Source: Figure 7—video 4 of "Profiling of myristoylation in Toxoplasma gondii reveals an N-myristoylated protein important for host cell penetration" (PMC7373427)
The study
The authors catalogue Toxoplasma proteins carrying the lipid myristate at their N-terminus, then study one, the microneme protein MIC7, using parasites whose own MIC7 gene can be removed with rapamycin (RAPA) and that carry a second, tagged copy.

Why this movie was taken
It is one of a set comparing how tachyzoites of different MIC7 genotypes interact with host cells. This line is Myc-cMut after RAPA: the original MIC7 is removed, leaving a Myc-tagged copy with its N-terminal glycines changed (G2K/G3A) so that it cannot be myristoylated. Host cells are human U2OS cells stably expressing GFP-GPI, which marks the plasma membrane. Left panel: bright field. Right panel: GFP-GPI fluorescence of the same field, in grey; the parasites carry no stated fluorescent marker. Live spinning-disk microscopy. The printed clock is minutes:seconds, from 00:00 to 01:17. Scale bar 5 µm.

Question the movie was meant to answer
How does a tachyzoite of this line behave when it meets a host cell, and what do its shape and the host plasma membrane do over time?

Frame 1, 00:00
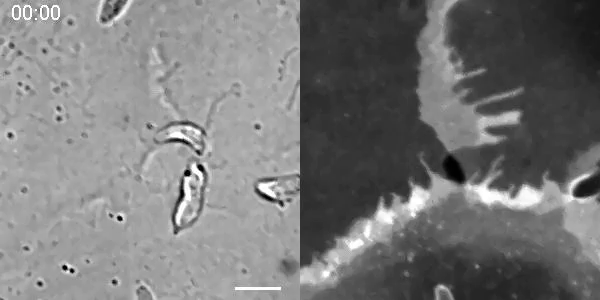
Toxoplasma tachyzoites are motile, crescent-shaped cells that must enter a host cell to replicate. In work on this parasite, micronemes release adhesins at the apical end, an actin-myosin motor drives gliding, and the parasite squeezes through a ring-like moving junction while host plasma membrane folds inward to form the vacuole. Here the only MIC7 is a Myc-tagged copy that cannot be myristoylated, so the movie asks whether a parasite with that defect can still attach, enter and keep its shape. GFP-GPI marks host membrane and would reveal any infolding around a parasite.

At the start the tachyzoites are outside or at the surface of the host cells. Two lie close together, one strongly curved and one elongated, at a U2OS cell's margin, where the membrane is bright, probably because neighbouring lamellae overlap and fold there, and bears fine filopodia or retraction fibres. A small, sharply bounded GFP-free patch sits between this margin and a neighbouring host protrusion. No parasite overlies it, and thin host membrane surrounds it, so it is probably a gap where the host cells leave the substrate bare. Neither paired parasite has a GFP-GPI-lined pocket, so the frame supports contact but not penetration. A third parasite farther along the margin already has a bright GFP-GPI rim, so host membrane is pressed against it or wraps it.

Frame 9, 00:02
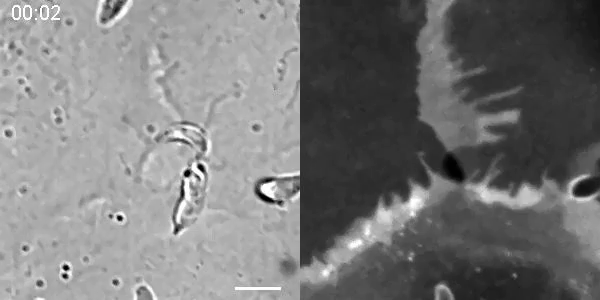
The parasites stay in place and do not glide over these two seconds. In other work, tachyzoites glide at roughly 1-3 µm per second, so active gliding should have shown as a clear displacement. The curved cell and its elongated neighbour keep their positions and broad shapes; the slight softening of the curved outline is probably a focus shift. The GFP-free gap beside them keeps its outline, and host membrane has neither advanced over a parasite nor folded inward, so there is no sign of entry. GFP-GPI dims by about a tenth across the host cells and its fine detail blurs, while filopodia and margin keep their layout; that fits a focus change better than bleaching or membrane loss.

The bright GFP-GPI rim around the third parasite holds steady, on both sides of its body, so a single focal plane cannot tell enclosure from close contact.

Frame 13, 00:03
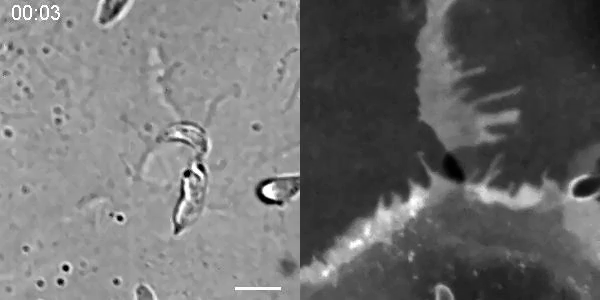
The tachyzoites remain parked at the host margin, and nothing over this second points to motor-driven entry. The curved parasite and its neighbour keep their positions and shapes, touching end to end. Each is roughly 5-8 µm long, close to a whole tachyzoite, which favours two cells over one parasite pinched at a moving junction. The bright GFP-GPI rim around the third parasite holds steady, with no new infolding. Some GFP-GPI spots inside the U2OS margin fade, possibly vesicles shifting out of focus or image noise.

The GFP-free gap lies in the curved cell's concavity without any parasite over it, and keeps its size. It is darker than its surroundings, whose dim signal is probably thin host membrane, so it marks uncovered substrate within reach of the curved parasite and is not evidence of contact.

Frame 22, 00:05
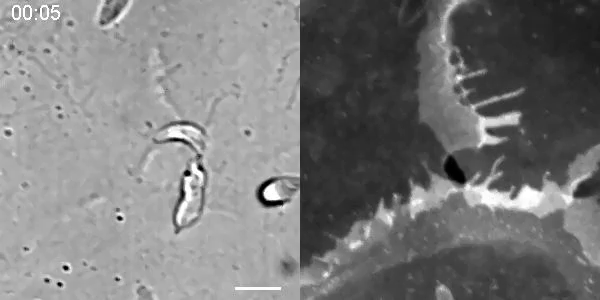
The tachyzoites still show no glide or entry; the clearest change lies in which part of the host cells is being imaged. GFP-GPI brightens and sharpens across several cells at once, with retraction fibres and small surface puncta resolving together, so the focal plane has probably moved toward the host cells' adherent surface. The curved parasite looks slightly more open and its neighbour a little straighter, but this is too small to separate from refocusing. The bright rim around the parasite farther along the margin shrinks to one side while its body stays put in bright field, probably because the plane now cuts below it rather than because host membrane has let go.

The sharper plane also resolves a thin GFP-GPI rim around the tip of a fourth parasite, which is cut off by the field edge and GFP-free inside. It may already lie in a vacuole or be pressed against host membrane. The bright margin now resolves into overlapping lamellae with small folds, and the unchanged GFP-free patch where their edges meet again fits an uncovered gap.

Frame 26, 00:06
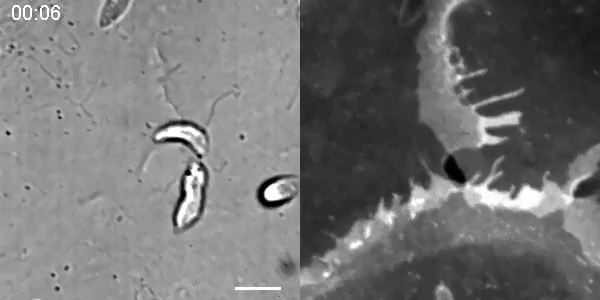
The tachyzoites remain attached without gliding or entering. The curved cell and its elongated neighbour keep their positions and end-to-end contact; both look plumper and smoother in bright field, but the parasite farther along the margin and the thin host fibres change contrast too, so a focus shift explains this better than several parasites swelling together. No constriction travels along either body, as it would if one were pushing through a moving junction.

Comparing the panels, the elongated parasite overlies the bright strip of overlapping host lamellae, yet leaves no GFP-GPI outline or pocket there. It probably rests above this plane, on the host surface, so a shallow infolding higher up cannot be excluded.

A host filopodium beside the GFP-free gap appears nearly 1 µm longer, faster than filopodia usually grow, so it was probably just better resolved. The gap is unchanged, again fitting uncovered substrate.

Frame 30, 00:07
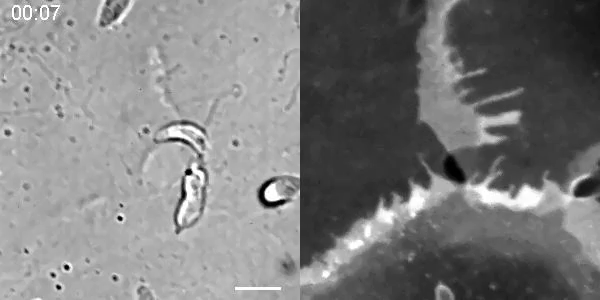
The tachyzoites still neither glide nor enter, and the plumper look of the previous frame has reversed, which supports reading it as focus rather than swelling. The curved parasite and its elongated neighbour keep their positions and end-to-end contact. Both now have thinner outlines, and the neighbour again shows its tapered free end. The round dark spot at the side of its upper end has been there since the start and has not shifted along the body, so it is probably a refractile granule rather than a moving junction; neither body has shortened or advanced past it.

The host membrane keeps its layout. GFP-GPI looks brighter along one stretch of overlapping lamellae and on the filopodium beside the gap, while filopodia on the other side and surface puncta fade. This mixed change fits a slight focus shift better than membrane flowing to one site. The parasite farther along the margin remains a GFP-free body with a bright rim on one side, so host membrane still contacts it, without visible progress toward enclosure.

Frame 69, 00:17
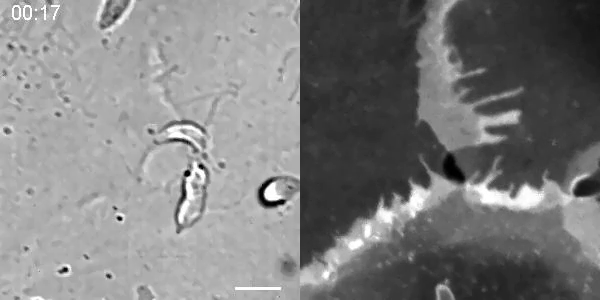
The tachyzoites remain stationary for another ten seconds, now long enough to be informative: in other work entry usually takes about 15-30 s, so a parasite passing through a junction should have advanced visibly. The elongated cell keeps its length, and the dark spot near its upper end does not travel along it. The curved parasite holds its bend. No GFP-GPI pocket forms around either, and the third parasite keeps its one-sided rim.

The motion lies mainly in the small granules around them. One moves nearly 3 µm toward the paired parasites' contact, mostly within the first five seconds, then slows; another nears the curved cell's free tip. Paired granules in the neighbouring host cell rearrange beside thread-like structures, possibly mitochondria. These are probably host vesicles or lipid droplets carried by motors, although particles outside the cells are possible, and nothing shows that the parasites recruit them.

The GFP-free gap becomes slightly comma-shaped as one edge indents, perhaps through small lamellar spreading.

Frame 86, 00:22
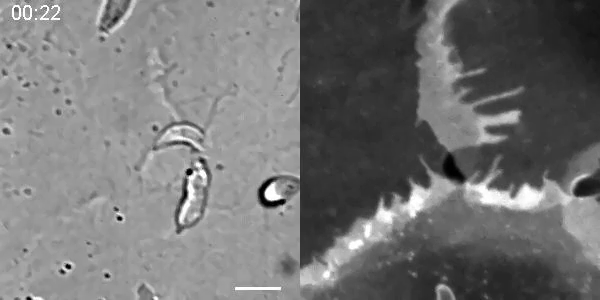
The tachyzoites stay attached for five more seconds without gliding or entering. The elongated cell keeps its length and tapered free end, and no GFP-GPI pocket forms around either paired parasite. The round dark spot beside its upper end stays put with a sharp outline, which fits a granule at the cell's side better than a moving junction.

The curved parasite changes only in the last second: its free tip drops by roughly 0.7 µm toward the thin arc-shaped thread below it, so the crescent looks more symmetric. The cell may have flexed or pivoted slightly while held at its other end. However, that other end also loses contrast, so refocusing could explain it, and one frame cannot settle this.

A thread beside the parasite fades and partly returns in bright field while the matching GFP-GPI filopodium persists, so the filopodium has not retracted. The third parasite's one-sided rim is steady, and granule movements are now small.

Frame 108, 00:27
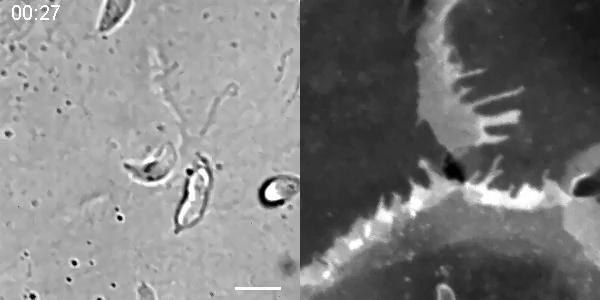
The curved tachyzoite has started moving, probably by actin-myosin gliding, so this line without myristoylated MIC7 can still drive motility. Its free tip leads, and by 00:24 its rear has left the elongated neighbour while the tip, marked by a dark spot, has reached the GFP-free gap. By 00:27 the crescent lies about 4-5 µm away with its concavity reversed. Roughly 1 µm per second fits gliding along a curved path, perhaps with a roll about the long axis. The tip drop I hesitated over was therefore probably the onset.

The parasite also seems to dive tip-first. At 00:25-00:26 its leading half has turned from bright with a dark outline to dark with a bright halo, while the trailing half keeps its earlier contrast; the elongated neighbour does not change, so this is not refocusing. In a comparison movie of parasites with normal MIC7, the same contrast change advances from the tip as the parasite enters. Here, however, no closed GFP-GPI pocket forms, so the parasite may only be tipping down into the gap between host cells. The gap's edges turn ragged, and the filopodium meeting its tip becomes blunt and bulbous, which suggests direct contact with host membrane. The elongated and third parasites stay put.

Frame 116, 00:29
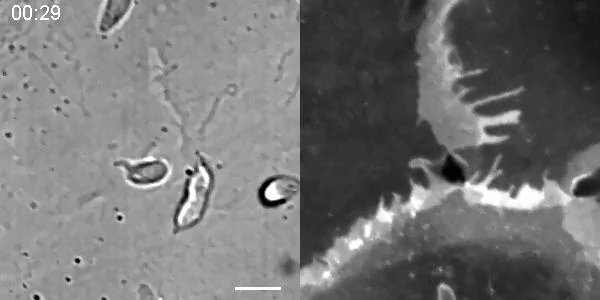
The moving tachyzoite has largely stopped travelling and is now deforming against the host membrane. Its raised trailing end folds back by 00:28, and by 00:29 the crescent is a compact oval about 5 µm long with a narrow, tail-like extension. The change to a dark interior with a bright halo has now reached the whole body, while the elongated neighbour stays bright, so the parasite has probably sunk to a lower level than before, close to the substrate. The body's centre barely shifts, so the new outline comes from bending, rolling or tilting rather than gliding.

The host filopodium, blunt a moment ago, curls into a hook where the extension lies, so the "tail" may be partly host membrane. The parasite is probably pulling or twisting it. The GFP-free gap widens under the other end, and a thin GFP-GPI strand appears along its edge, suggesting lamellae being displaced.

In other work with GFP-GPI hosts, tachyzoites twist late in entry, helping to seal the vacuole. That could apply here, but no closed GFP-GPI outline surrounds this body, so a parasite wedged into the gap or under a lamella's edge remains equally possible. The elongated and third parasites are unchanged.

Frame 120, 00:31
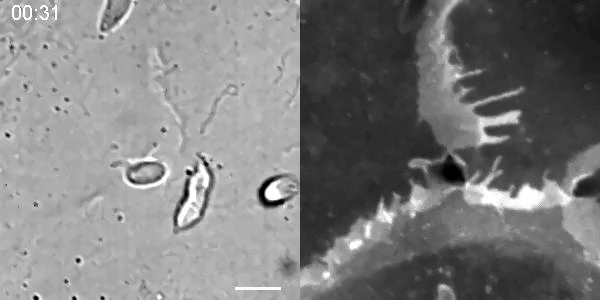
The displaced tachyzoite stays where it stopped and settles into a smooth oval about 4.5 µm long, as if it has rounded up or is seen tilted from one end. The "tail" now lies as a separate thread along its upper edge, matching the GFP-GPI filopodium, so it was probably host membrane rather than an extension of the parasite.

The host membrane is being redrawn around this body. The hooked filopodium flattens, and a thin GFP-GPI strand now links it to the tip of the neighbouring host cell, while the lamella between filopodium and gap dims as the GFP-free area widens. Together with the strand and lamellar edge on its other sides, host membrane borders much of the parasite. That could be an early pocket, but the parasite may simply be pushing lamellae aside or lifting them out of the plane; the border is uneven and no entry constriction is visible. The elongated and third parasites are unchanged.

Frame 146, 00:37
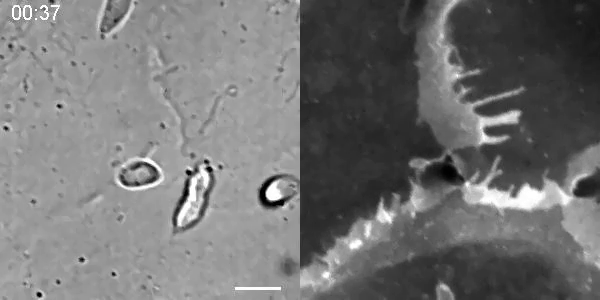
The displaced tachyzoite now creeps rather than glides: its body shifts about 0.7 µm away from the elongated neighbour over six seconds, roughly a tenth of its earlier speed. It stays a plump oval nearly 5 µm long, with one end slightly pointed. Because this compact form has lasted, it is unlikely to be a passing flex; the cell has either rounded up or stayed tilted.

The host membrane changes with it. The dark, GFP-free area spreads in the same direction and gains a smooth, rounded edge where dim lamella had been, so it now resembles the parasite's footprint merged with the original gap. The filopodium and its strand arch over one side, and lamella borders the other. This strengthens the case that the parasite is reshaping host membrane, perhaps as a forming pocket, but the border remains uneven and no entry constriction shows, so pressing lamella aside fits equally well.

The elongated and third parasites remain in place.

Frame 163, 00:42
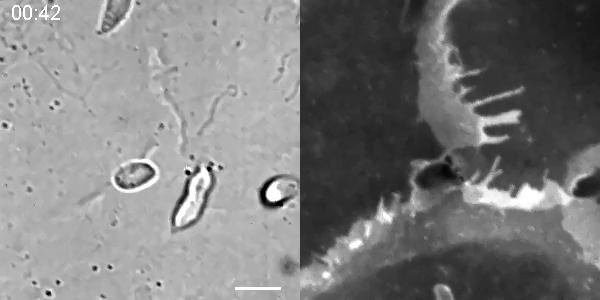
The displaced tachyzoite keeps creeping away from its elongated neighbour, about 0.5 µm in five seconds, and host membrane now borders its advancing end. At 00:37 the swollen filopodium tip and the nearby lamellar point were separated by an opening. The lamellar point gradually extends up toward the filopodium, and by 00:42 a thin GFP-GPI line joins them while the bulbous tip flattens. The GFP-free area spreads with the parasite and now closely matches its oval outline, so much of it is probably the parasite excluding or displacing host membrane, no longer just the original gap.

A rim at the leading end fits host membrane being pushed ahead as a pocket, and strengthens the case for infolding. However, the trailing side remains ragged, and a lamella draped against a surface-bound parasite would look alike in one plane. The parasite stays a plump oval without a constriction, so penetration remains unproven. The elongated and third parasites stay put.

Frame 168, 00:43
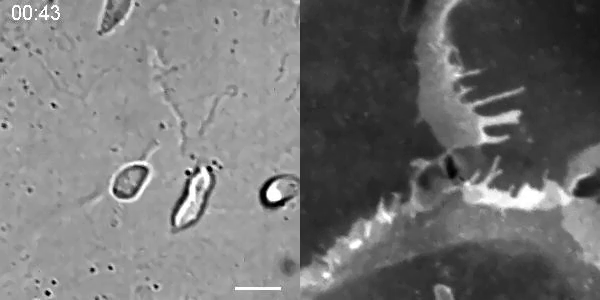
The displaced tachyzoite abruptly turns: within a second its oval body rotates by roughly 25°, standing more upright, and shifts about 0.8 µm deeper toward the underlying host cell. That is much faster than its recent creep, so stored tension may have been released or its motor engaged again.

The host membrane rearranges at the same moment. Dim GFP-GPI signal returns across most of the dark area as the body moves off it, leaving a narrow slit behind the parasite, where the original gap lay, and a greyer hollow under part of the body's new position. The widened dark area was therefore mostly the parasite's footprint, and the slit is the uncovered substrate that was there before. Filling this fast is better explained by displaced lamella springing back, or membrane entering the focal plane, than by lamellipodial growth.

In other work, twisting accompanies vacuole closure. This turn could be that, but the hollow has no continuous bright rim, so rolling on or under a lamella fits too. The other parasites stay put.

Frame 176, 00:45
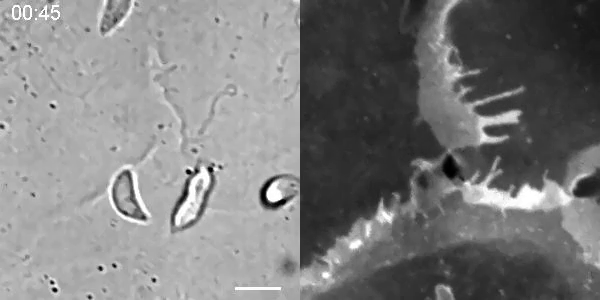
The displaced tachyzoite springs back from an oval into a crescent, swings round and moves on along the host cell's margin. In two seconds it keeps turning in the same sense, by roughly 70°, and its centre travels about 1.8 µm, most of it in the first second. By 00:44 it is more than 6 µm long, with a tapered, dark-spotted tip leading toward the cell interior. About 1 µm per second is consistent with renewed actin-myosin motility, with elastic unbending probably adding to the first jump. Such rapid recovery means the oval was probably a bent or tilted parasite, not one rounded up as I suggested. Its interior stays dark with a bright halo, so it has not risen back to its neighbour's level.

Host GFP-GPI also argues against a pocket at the earlier site: the grey hollow shrinks but does not travel with the body, so it was probably a dent or thin spot in the lamella. The slit behind the parasite reopens to about the size of the original gap as the lamella beside it shifts. Under the new position, faint strands and dim patches appear, perhaps wrinkling or shallow indentation, but no rim follows the crescent and no constriction marks it. Penetration is still unproven. The other parasites stay put.

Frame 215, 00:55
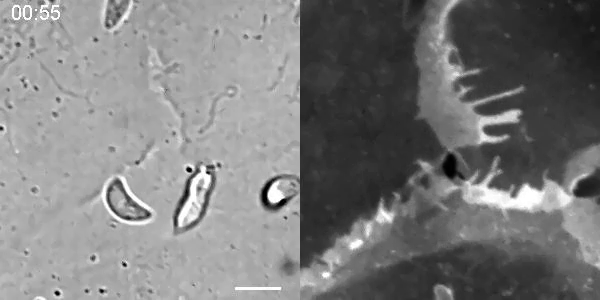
The crescent tachyzoite's glide ends and becomes a slow pivot. Over the first four seconds its body rotates by about 20°, with the end nearest the earlier contact site swinging roughly 1.5 µm while the tapered, dark-spotted tip shifts far less; afterwards it nearly stops. The turn continues in the sense it has kept since it was an oval. A pivot of this kind suggests that adhesion near the tip holds while the motor, or elastic recoil of the bent body, swings the rest. The parasite keeps its length and curve, so its cortex looks intact, and no constriction forms in ten seconds, arguing against productive entry.

The host membrane responds locally. Within about three seconds GFP-GPI under the parasite's lower limb falls by roughly a quarter and stays there, while the same host cell nearby is unchanged, so the parasite is probably denting, thinning or lifting the membrane out of this plane. The slit narrows to an oval and a fine GFP-GPI strand becomes clear beside it, while the small hollow near the swinging end gains a sharper, patchy border and another strand stays beneath the body. These fit a lamella being tugged or wrinkled; neither patch, hollow nor strand outlines the crescent, so no vacuole is evident. The elongated and third parasites remain in place.

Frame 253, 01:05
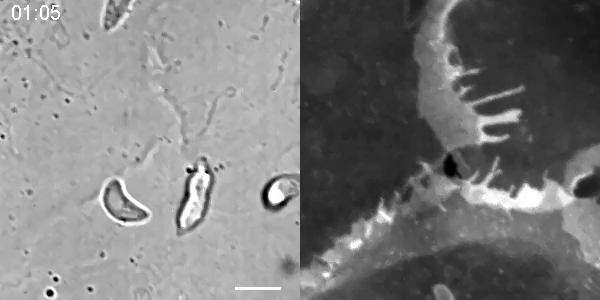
The crescent tachyzoite has stopped its pivot and now rests at the host cell's margin, shifting by less than half a micrometre in ten seconds. Since it was moving at about 1 µm per second earlier, the pause probably reflects idle motility or firm adhesion rather than a damaged motor, though the frames cannot tell which. It keeps its length, curve and tapered tip, with no constriction and no GFP-GPI rim following its outline. It has now spent about 20 seconds at this site, around the usual duration of entry, without visible progress. Its interior is still dark with a bright halo, unlike its elongated neighbour's, so it probably still lies lower than that parasite; whether it is above the lamella or wedged beneath it cannot be told here.

The host membrane both repairs and loosens. Dim lamella beside the slit becomes brighter and more continuous, nearly back to its level before contact, and the slit's small side-branch shortens, as if displaced membrane is spreading back. At the same time a second small hollow opens at the margin next to the first, enclosed by a thin GFP-GPI strand, so the edge there is probably still being pulled apart or left uncovered. The first hollow, the dim patch under the lower limb and the strand persist, but none develops into a pocket.

The elongated tachyzoite tilts by at most a few degrees without advancing, and the third parasite keeps its one-sided rim.

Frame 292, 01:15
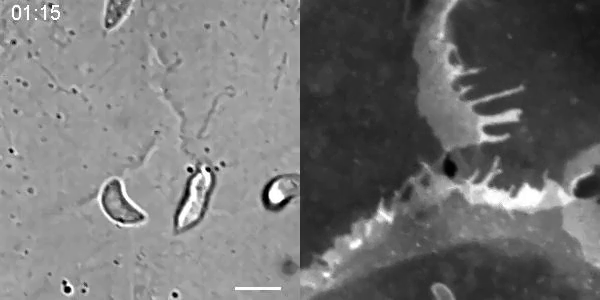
The crescent tachyzoite stays where it stopped and makes no visible attempt to enter: over ten seconds it shifts by about a quarter of a micrometre and swings back by only about 5°, keeping its curve, length and tapered tip. About 30 seconds have now passed at this site without a constriction or advance, so stable attachment, on or under the lamella, is more likely than a slow invasion. Its retained crescent suggests that the cytoskeleton supporting its shape is intact; whether losing MIC7 myristoylation causes the stall needs counts of many parasites in each line.

The host membrane changes only subtly. The short GFP-GPI strand bends and fades late in the interval. The dim patch under the lower limb is still there and has brightened very slightly, so membrane there stays dented, thinned or lifted out of this plane without deepening; it lacks a bright rim and does not match the crescent, so it is not evidence of a vacuole. Both small hollows at the margin persist. The slit loses its side-branch, and the lamella beside it has regained its level before contact, consistent with continued lamellar relaxation.

The elongated and third parasites remain in place.

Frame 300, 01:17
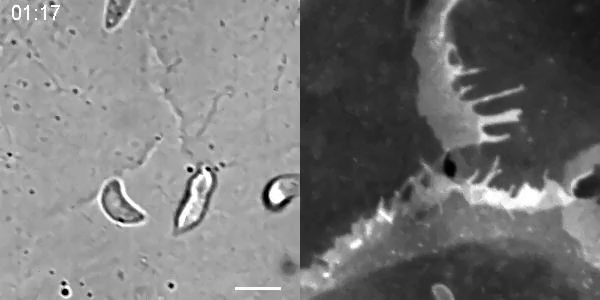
The crescent tachyzoite ends the movie still at the host cell's margin without visible entry: over these last two seconds its position, curve and length do not visibly change, and no constriction forms.

The short GFP-GPI strand near it is visible again, so its fading was probably a focus shift or a thin membrane fold moving through the plane. The dim patch under the lower limb keeps its reduced signal, so the local effect on host membrane outlasts that change. The slit keeps its oval shape, and the elongated and third parasites stay put.

Taken together, this parasite without myristoylatable MIC7 could glide, tip down at a gap between host cells, bend, recover its crescent and displace host lamellae, but no GFP-GPI-lined vacuole is seen around it in 77 seconds. In two comparison movies of parasites with intact MIC7, a GFP-GPI outline grows around the entering body and encloses it in about 15 seconds, so an ordinary entry in this plane should have been visible. Motility and shape recovery are thus retained, whereas a failure to enter caused by the mutation cannot be concluded from one cell.

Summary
Tachyzoites glide with an actin-myosin motor and apical adhesins, then in other work enter through a moving junction as host membrane folds in. Here two parasites lay end to end at a U2OS margin of overlapping, folded lamellae, essentially still until about 00:22. The curved one then left its neighbour, probably gliding at about 1 µm per second, and its tip reached a bare gap between host cells. From the tip backward its bright-field contrast inverted and stayed inverted to the end, while its neighbour's did not, so it probably sank toward the substrate. At 00:27-00:31 it stopped and shortened to an oval about 4.5-5 µm long, while a host filopodium hooked and thin membrane strands appeared beside it. It crept until 00:42 as the dark area beneath it tripled, then turned by roughly 95° and by 00:45 was a crescent again, about 2.5 µm farther over the margin. It pivoted until about 00:49, then rested to 01:17. The lamella where the oval had lain filled in again, but the margin where the crescent came to rest stayed dimmer, with two small hollows. No GFP-GPI-lined vacuole formed around it. The elongated and third parasites stayed put.

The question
The movie answers this partly. This tachyzoite could attach, move and deform the host margin, but showed no clear entry. Its shape change was temporary: crescent at 00:00, oval at 00:29, crescent at 00:45 and 01:17. Bending or tilting explains this better than lasting rounding. Host membrane was hooked, stretched and displaced (00:29-00:45), but no continuous GFP-GPI rim followed the body and no constriction travelled along it. In comparison movies with intact MIC7 (MIC7HA and Myc-cWT) a GFP-GPI outline grew around the parasite and enclosed it in about 15 s; in the line that lost MIC7 a small ring formed at the tip, membrane strands ran along the body and the parasite withdrew. This parasite resembles the latter in its strands and lack of a vacuole, but showed no tip ring. The oval phase could be an aborted entry or a parasite wedged at or under a lamella's edge; one focal plane cannot decide or exclude shallow infolding. One cell per line cannot assign the failure to lost MIC7 myristoylation.

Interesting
1. Granules gathered at the elongated parasite's upper end: one or two at 00:00, several at 00:45 and 01:17. They could be transported host vesicles, or debris caught on secreted adhesin. The gathering is fairly clear; its cause is not. Endosome, lysosome and lipid-droplet dyes, with microtubule inhibition, would test this.

2. Host membrane recovered unevenly. GFP-GPI where the oval lay fell to about a third by 00:42 and was back at its starting level by about 01:10, whereas the bright margin beside it began dimming before the parasite crossed it and ended at about half, against about a tenth lost farther along; part of both losses is a focus shift at 00:28-00:31. The single lamella was probably pushed or lifted aside and sprang back, while overlapping edges were pulled apart or remain displaced by the parasite, which is moderately likely; independent host retraction is possible. Volumetric GFP-GPI imaging with an actin marker, with and without a parasite myosin inhibitor, would help.

3. A fourth parasite, cut off at the upper field edge, has a thin GFP-GPI rim around its tip (clear at 00:05 and 00:37). It might already be in a vacuole, meaning the line can enter, or pressed against a lamella; confidence is low. A brighter rimmed profile at the lower edge persists, although the parasite-like outline over it fades after 00:22, and it carries GFP-GPI inside, so it may be a host protrusion. Staining for external parasites without permeabilisation, plus a vacuole marker, would decide.

